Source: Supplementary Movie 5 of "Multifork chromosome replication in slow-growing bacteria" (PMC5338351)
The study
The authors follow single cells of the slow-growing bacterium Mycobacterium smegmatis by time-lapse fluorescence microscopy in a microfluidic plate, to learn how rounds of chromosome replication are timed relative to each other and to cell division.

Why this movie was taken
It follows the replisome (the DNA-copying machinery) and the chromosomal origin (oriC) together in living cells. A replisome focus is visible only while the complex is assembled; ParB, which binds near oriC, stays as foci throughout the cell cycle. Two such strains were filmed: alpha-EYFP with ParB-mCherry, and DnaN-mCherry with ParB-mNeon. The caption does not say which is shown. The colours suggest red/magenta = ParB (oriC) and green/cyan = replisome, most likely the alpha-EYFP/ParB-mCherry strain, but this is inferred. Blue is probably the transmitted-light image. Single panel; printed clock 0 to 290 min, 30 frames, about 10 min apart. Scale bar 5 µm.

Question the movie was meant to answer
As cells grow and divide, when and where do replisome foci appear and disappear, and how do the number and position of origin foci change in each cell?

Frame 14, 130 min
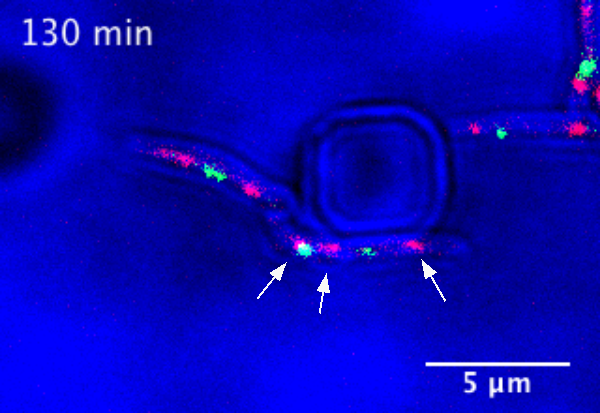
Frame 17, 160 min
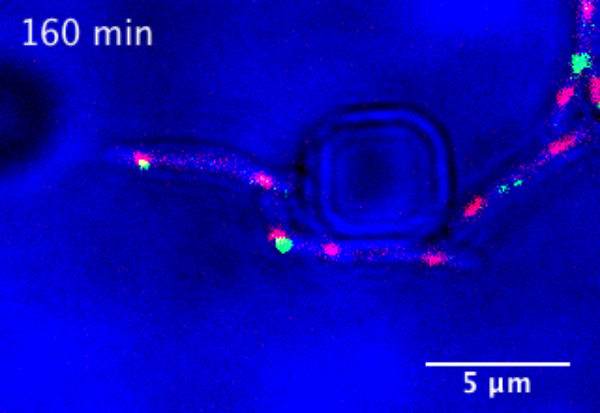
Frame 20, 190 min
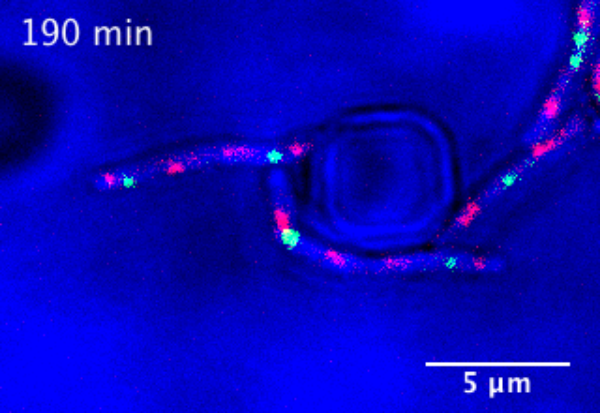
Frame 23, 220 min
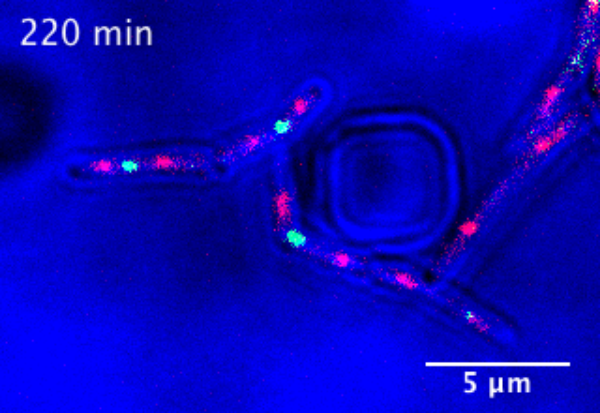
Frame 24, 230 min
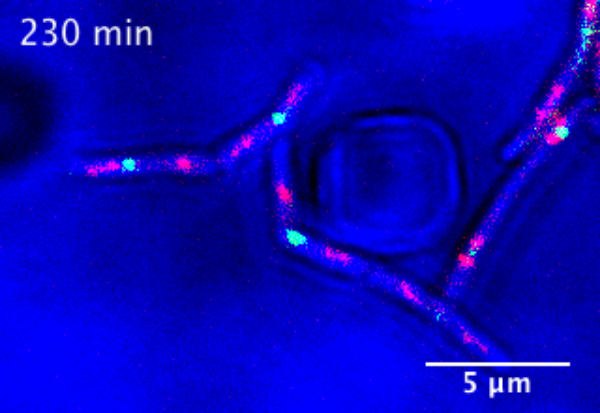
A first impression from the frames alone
The second origin of a cell is never seen to fire before the old replisome has gone, so no followed cell exceeds two active rounds. Seen: in the pillar sister the inner origin fires at 130 min during the old round, but the outer origin shows a replisome only at 170, in the frame after the old one is lost (160). In its sister the old mid-cell replisome is gone at 160 as the outer origin fires, and the inner follows by 170. The neighbour loses its replisome at 220 and both origins have one at 230. In the pillar sister's older-round daughter the old focus is gone at 280 with one new focus, and the second comes by 290. The free-pole daughter has a new focus at 280 with the old one still present, and its other origin has not fired by 290. Inference: the first origin may escape control while the old round runs, but the second may wait for termination, for example because replisome parts or DnaA-ATP are released then, or because total active rounds are limited. This would explain why the delay between origins is long only when rounds overlap. Known: in E. coli, sister origins in one cell usually fire nearly together, so a rule tied to termination would differ. Overlap itself is not claimed as new.

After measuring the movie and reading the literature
Second origin need not wait for termination
In one movie the second chromosome copy of each cell seems to start copying only after the previous round has ended, but in another movie of the same study one cell starts both copies while the old round runs on for about 40 more minutes, so there is no strict rule.

The first reader proposed that in Mycobacterium smegmatis one origin may start a new round while the old one runs, but the second waits until the old replisome is gone, capping a cell at two active rounds. Across the paper's movies this fails in 1 of 3 overlapping cycles in which both new origins could be scored.

The Movie 5 sequences are real. In the pillar sister the inner origin gains a replisome at 130 min, old foci persist to 150, none remain at 160, and the outer origin shows a faint focus at 170 that strengthens at 180. The free-pole sister, the neighbour and the older-round daughter also lose the old focus before or as the second origin fires. But these three are cycles without scored overlap, so only 1 of 4 tests the rule. Fig. 2b outlines that one as already divided in the panel matching clock 160, although separation is clear in transmitted light only near 220. Timing is also confounded: replication lasts about 145 min in this strain, so an origin firing on schedule fires close to termination. The late origin fires about 160 min after the previous initiation, as in the non-overlapping sister.

Movie 2, with the same replisome marker, gives one cycle for and one against. At 150 min one new focus appears beside the old; the other end follows at 200, after the old is last seen faintly at 190. Later, a cell whose mid-cell replisome traces to 200-210 min gains foci at both quarter positions at 290. All three stay well above background through 330; the middle is lost by 340 and the outer two persist. No constriction is seen. Both new rounds therefore overlap the old by about 40 min. Movie 2 has no origin label, so assigning rounds is inference, though the authors' arrows and caption agree.

The paper says the same in numbers: in 90% of reinitiating cells one sister origin re-duplicates early, and in 10% both do. It suggests competition for limiting factors. A later review treats such overlap as stochastic.

Seen: the order in Movie 5, and its violation in one Movie 2 cell. Untested: the cause. Independent scatter of origin firing, perhaps with soft competition, suffices; 2 of 3 cycles and one unfinished Movie 4 daughter would also fit a statistical delay of the second origin. Testing that needs many cells at 1-2 min intervals with a terminus label. A strict gate is refuted, and the asymmetry itself is the paper's own result, so interest is low.

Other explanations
1. Strict termination gate: contradicted by 1 of 3 scorable overlapping cycles and by the paper's 10% class. About 5%.
2. Soft competition for limiting replication factors, making a second early firing less likely: proposed by the authors, compatible with 2 of 3 cycles here and the 90:10 split; untested. About 40%, not exclusive of independent scatter.
3. Division or a new compartment releases the second origin: possible for the pillar sister, outlined as divided at the matching panel. It does not fit the free-pole sister, whose origins fire at 160-170 min while its halves separate near 220. Under 10% as a general cause.
4. Sampling and display threshold: can produce exact one-frame orders, not the 40-min delay in the pillar sister.
5. Movie 2's middle focus is a sister replisome of a new round: mid foci are split at 280. But by 290 the three lie at 0.28, 0.50 and 0.79 of cell length, the middle alone is lost while the outer two persist, and the caption describes additional replisomes at the midcell of future daughter cells. About 10%.

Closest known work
Nearest: PMC5338351 (source, opened): same cells, same asymmetric reinitiation, same limiting-factor idea, and an explicit 10% class that re-duplicates both origins. What is left as new is only the timing of the late origin relative to termination, for which 3 overlapping cycles is too few.
PMC5871693 (review, passages opened): E period and multifork in M. smegmatis as stochastic overlap of similar growth increments; supports no gate, does not treat second-origin timing in the passages read.
PMC5461407 (C. glutamicum, passages opened): overlapping C periods with both origins initiating simultaneously; different, diploid organism.
PMC2288635 and PMC6890467 (E. coli; search abstracts only, not opened).
No paper proposing a termination gate on the second origin was found.

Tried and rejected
- Septum dividing the three-focus Movie 2 cell: no constriction in transmitted light at 290-350 min; a septum not yet visible cannot be excluded without a membrane stain.
- Three foci as noise: all exceed the cell median at least sixfold at 290-330; the same profile finds one or two clustered mid foci before 290 and no comparable middle focus after 330.
- Movie 4 at 460-480 min has new rounds at both ends while an older right-hand round runs. Not counted: septum visible from about 500 min, and DnaN persists after termination.
- Movie 3 DnaN clusters and Movie 1: foci could not be assigned to origins or rounds.
- Repeated frames: none; every consecutive frame difference is at least 4.8 grey levels.
- Correction on re-check: an earlier draft misread the 320 and 330 min peaks in a check and said the middle focus fades; it is strong (124, 102) until lost by 340.

